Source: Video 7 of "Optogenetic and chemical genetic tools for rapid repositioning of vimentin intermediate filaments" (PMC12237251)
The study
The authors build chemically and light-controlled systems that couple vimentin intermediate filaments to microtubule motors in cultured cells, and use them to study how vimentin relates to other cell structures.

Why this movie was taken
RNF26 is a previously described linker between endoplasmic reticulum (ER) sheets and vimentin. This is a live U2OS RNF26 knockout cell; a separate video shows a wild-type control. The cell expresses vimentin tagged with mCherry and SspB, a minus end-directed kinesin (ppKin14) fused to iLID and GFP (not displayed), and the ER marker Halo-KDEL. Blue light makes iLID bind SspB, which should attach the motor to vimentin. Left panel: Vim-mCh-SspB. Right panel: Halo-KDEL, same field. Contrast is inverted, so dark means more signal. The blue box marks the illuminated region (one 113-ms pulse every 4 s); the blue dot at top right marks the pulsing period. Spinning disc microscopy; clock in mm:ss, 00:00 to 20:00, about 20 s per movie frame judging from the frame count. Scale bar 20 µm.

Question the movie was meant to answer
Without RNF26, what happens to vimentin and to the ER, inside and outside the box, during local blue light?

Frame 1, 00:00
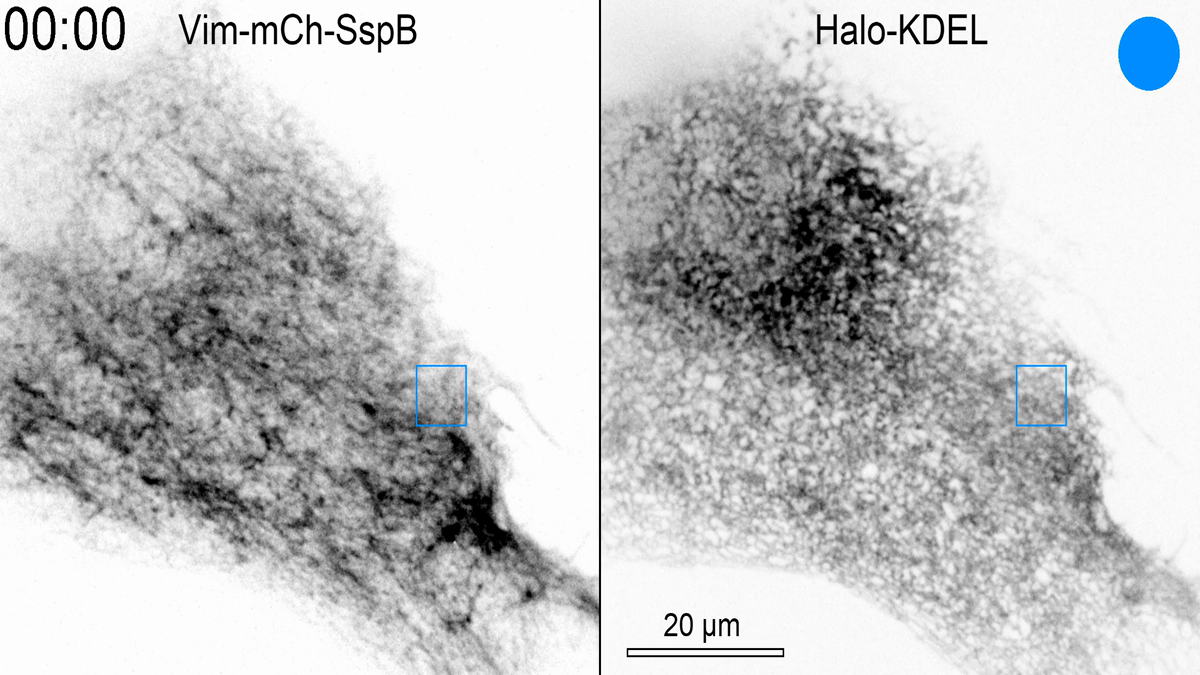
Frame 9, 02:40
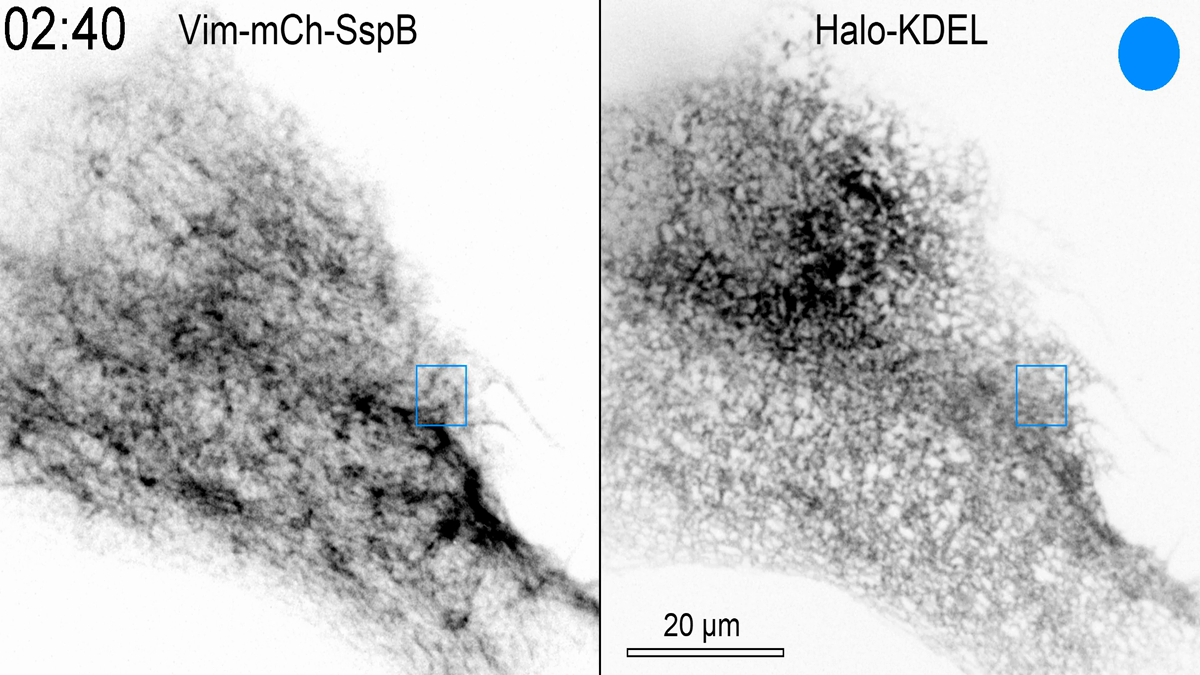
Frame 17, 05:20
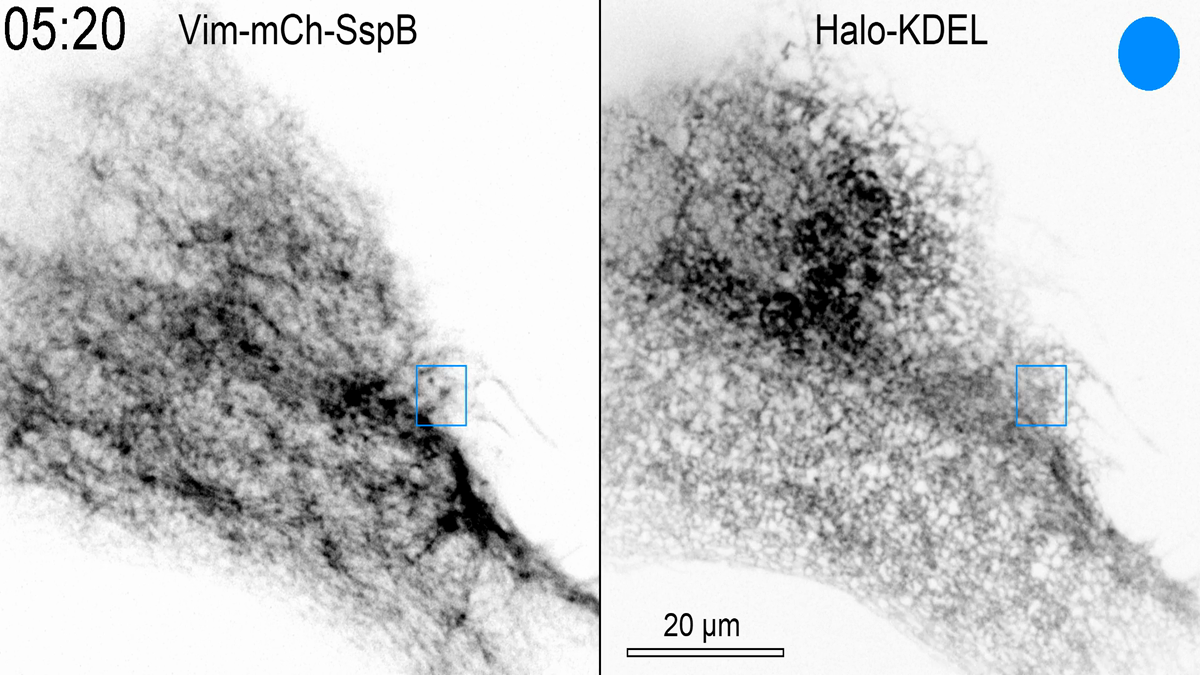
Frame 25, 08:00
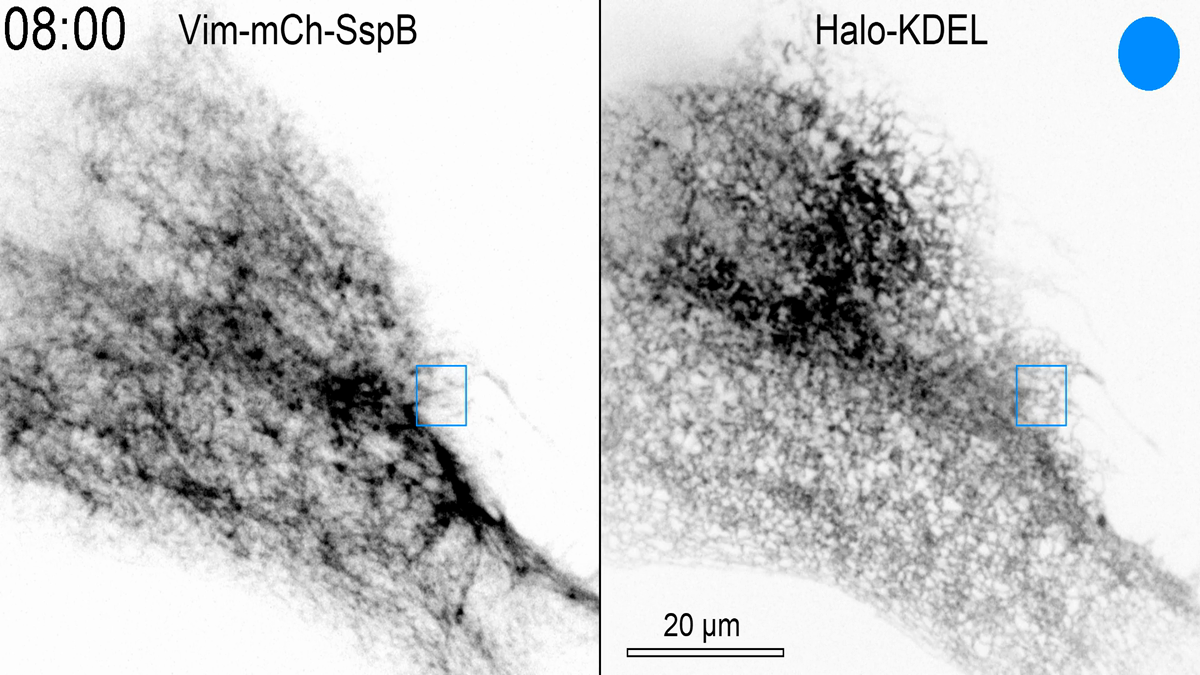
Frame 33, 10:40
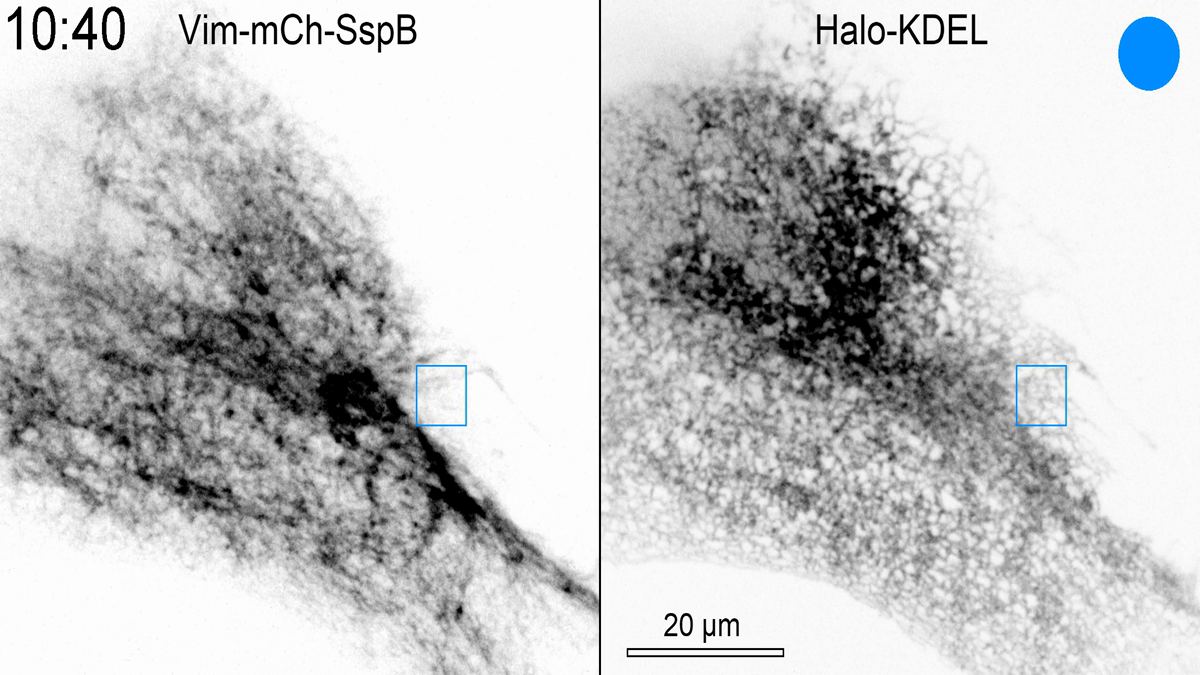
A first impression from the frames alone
Vimentin gathers first at a pre-existing node in the dark, perhaps too early to be filaments arriving from the patch. Frames: a compact dense vimentin spot is already present at 00:00, several micrometres inside the patch, and is the same spot that thickens from 01:40 and becomes the aggregate. It shifts by only about 1 µm while it grows. The notes put inward filament transport at about 0.7 µm/min or less, so filaments from the patch should need several minutes to cover 5-6 µm. Inference: the earliest growth probably comes from local vimentin drawn in around the node. Either activated iLID-ppKin14 diffuses out of the patch and works there, or tension spreads through the mesh almost at once and compacts it at its stiffest or best-anchored point. The node would then decide where the aggregate forms, so 'transport out of the light' would be only part of the mechanism. A faster subset of filaments, or scattered blue light, could also explain it.

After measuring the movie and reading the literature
Vimentin first piles up outside the light
When blue light couples a motor to vimentin in a small patch of a cell, vimentin first thickens about 6 micrometres away in the dark, minutes before material from the patch could get there, because unlit network beside the patch is moving too.

In this RNF26 knockout cell, light couples a minus-end kinesin to vimentin in one small box near the edge. The first reader saw vimentin thicken not at the box but at a dense spot already present in the dark, and thought it too early for filaments from the patch.

Three tests that would settle the cause cannot be run on these files: marking patch vimentin, seeing the motor, and recording this cell before light. What can be tested is bulk flow, and it supports the timing. The spot lies 5.9 µm from the box in frame 1 and is clearly brighter by 01:40. Texture at the box's inner edge has then moved 0.6 µm, by 04:00 about 2 µm, and it reaches the spot's old place only near 09:40. Moving the first image along the measured flow, conserving signal, predicts the early gain well (38 against 32 grey levels at 01:40) with none of it from the box. The box holds about its starting signal until 04:00 while the unlit tail edge empties.

So early growth is best read as unlit network sliding inward with the lit part and piling up against network that is still. I first proposed that interior vimentin also flows back towards the node; the check went against this for the first four minutes. Clear opposing flow is seen only in the lower cell of Movie 8.

In 4 of 4 cells from three local-light movies, the largest gain outside the box at 04:00 contains no tracked box signal, but only two are clean: Movie 6 is heavily saturated, and flow explains half the gain in Movie 8's upper cell. A small pre-existing node is involved in 1 of 4. The node is not shown to choose the site: initial density hardly predicts gain, and the node itself travels almost 9 µm.

Evidence against certainty: Movie 5's cell, in the dark, had one local gain as large as the node's at 01:40, though its typical motion was small, 0.33 µm in four minutes. Fast minority filaments would escape the tracking. Network tension, escaped motor, scattered light and basal flow remain possible drives.

The paper plots only the box and says of another cell that local light leaves the rest of the cytoplasm unaffected. These four cells suggest checking that. Coupled filament networks and imperfect confinement of optogenetic tools are ordinary ideas, so this is a new case of a known kind.

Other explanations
1) Filaments from the patch supply the early growth (about 10%). For: bulk motion is inward. Against: 0.6 µm covered of 5.9 µm by frame 6, box signal not reduced, zero box-origin signal in the flow test. A minority of filaments faster than the tracker's search range (about 2 µm/min) is not excluded. 2) Activated iLID-ppKin14 leaving the box (about 35% as the drive; compatible with the main explanation). For: motor is diffuse in the dark, dark motion begins within the first minute. Against, weakly: lopsided zone, above the box 0.61 µm and tail edge 2.91 µm by frame 13, which microtubule layout could also give. 3) Basal edge flow or cell movement (about 15%): Movie 7 has no dark frames; Movie 5's dark flow is smaller but is one different cell and its largest dark local gain is not small. 4) Scattered or out-of-focus blue light (about 10%): cannot be tested. 5) Display, focus or bleaching artefact (<3%). 6) Node as special seed or anchor (about 10%): it travels 8.7 µm, density does not predict gain, and denser edge clusters lose signal; yet it is inside the zone of gain, so a contribution in this one cell is possible.

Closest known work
PMC12237251 (opened; source): same cells, local clearing and clustering. What is left as new: early pile-up in the dark is accounted for by movement of unlit network, without patch material. PMC12989643 (opened, matching passages; review): vimentin as an interpenetrating network repositioned by intermittent contacts rather than continuous filament transport; same idea, no local-light pull in the passages read. PMC12127793 (opened, matching passages; U2OS): filaments constrained by cross-links and moved by microtubule and actin forces; no imposed local pull. PMC9035595 and PMC12272537 (abstracts only): mechanical continuum across the cell; kinesin-driven de-mixing in vitro. Searches in checks gave no report of the specific finding; they cover only open papers by title and abstract.

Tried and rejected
Opposing flow as cause of early growth: came out against in Movie 7 and absent in Movie 8 upper at 10-35 µm; withdrawn. Node as seed: not supported. Unlit nodes growing everywhere: rejected; 71 peaks beyond 14 µm gain about 2 levels by frame 10, the 4 within 8 µm gain 38. Nearly stationary node: rejected. Net emptying of the box as early source: rejected. Tracking bias from brightening: background-subtracted tiles and kymographs agree on the box-side flow. Far-field drift is small but differs between trackings (-0.21,-0.11 µm for lower-left tiles; +0.03,+0.13 for all far tiles), so interior motions below about 0.3 µm are not trusted. Blue-dot detection in Movie 5 failed; light onset is from caption and Fig. 7.

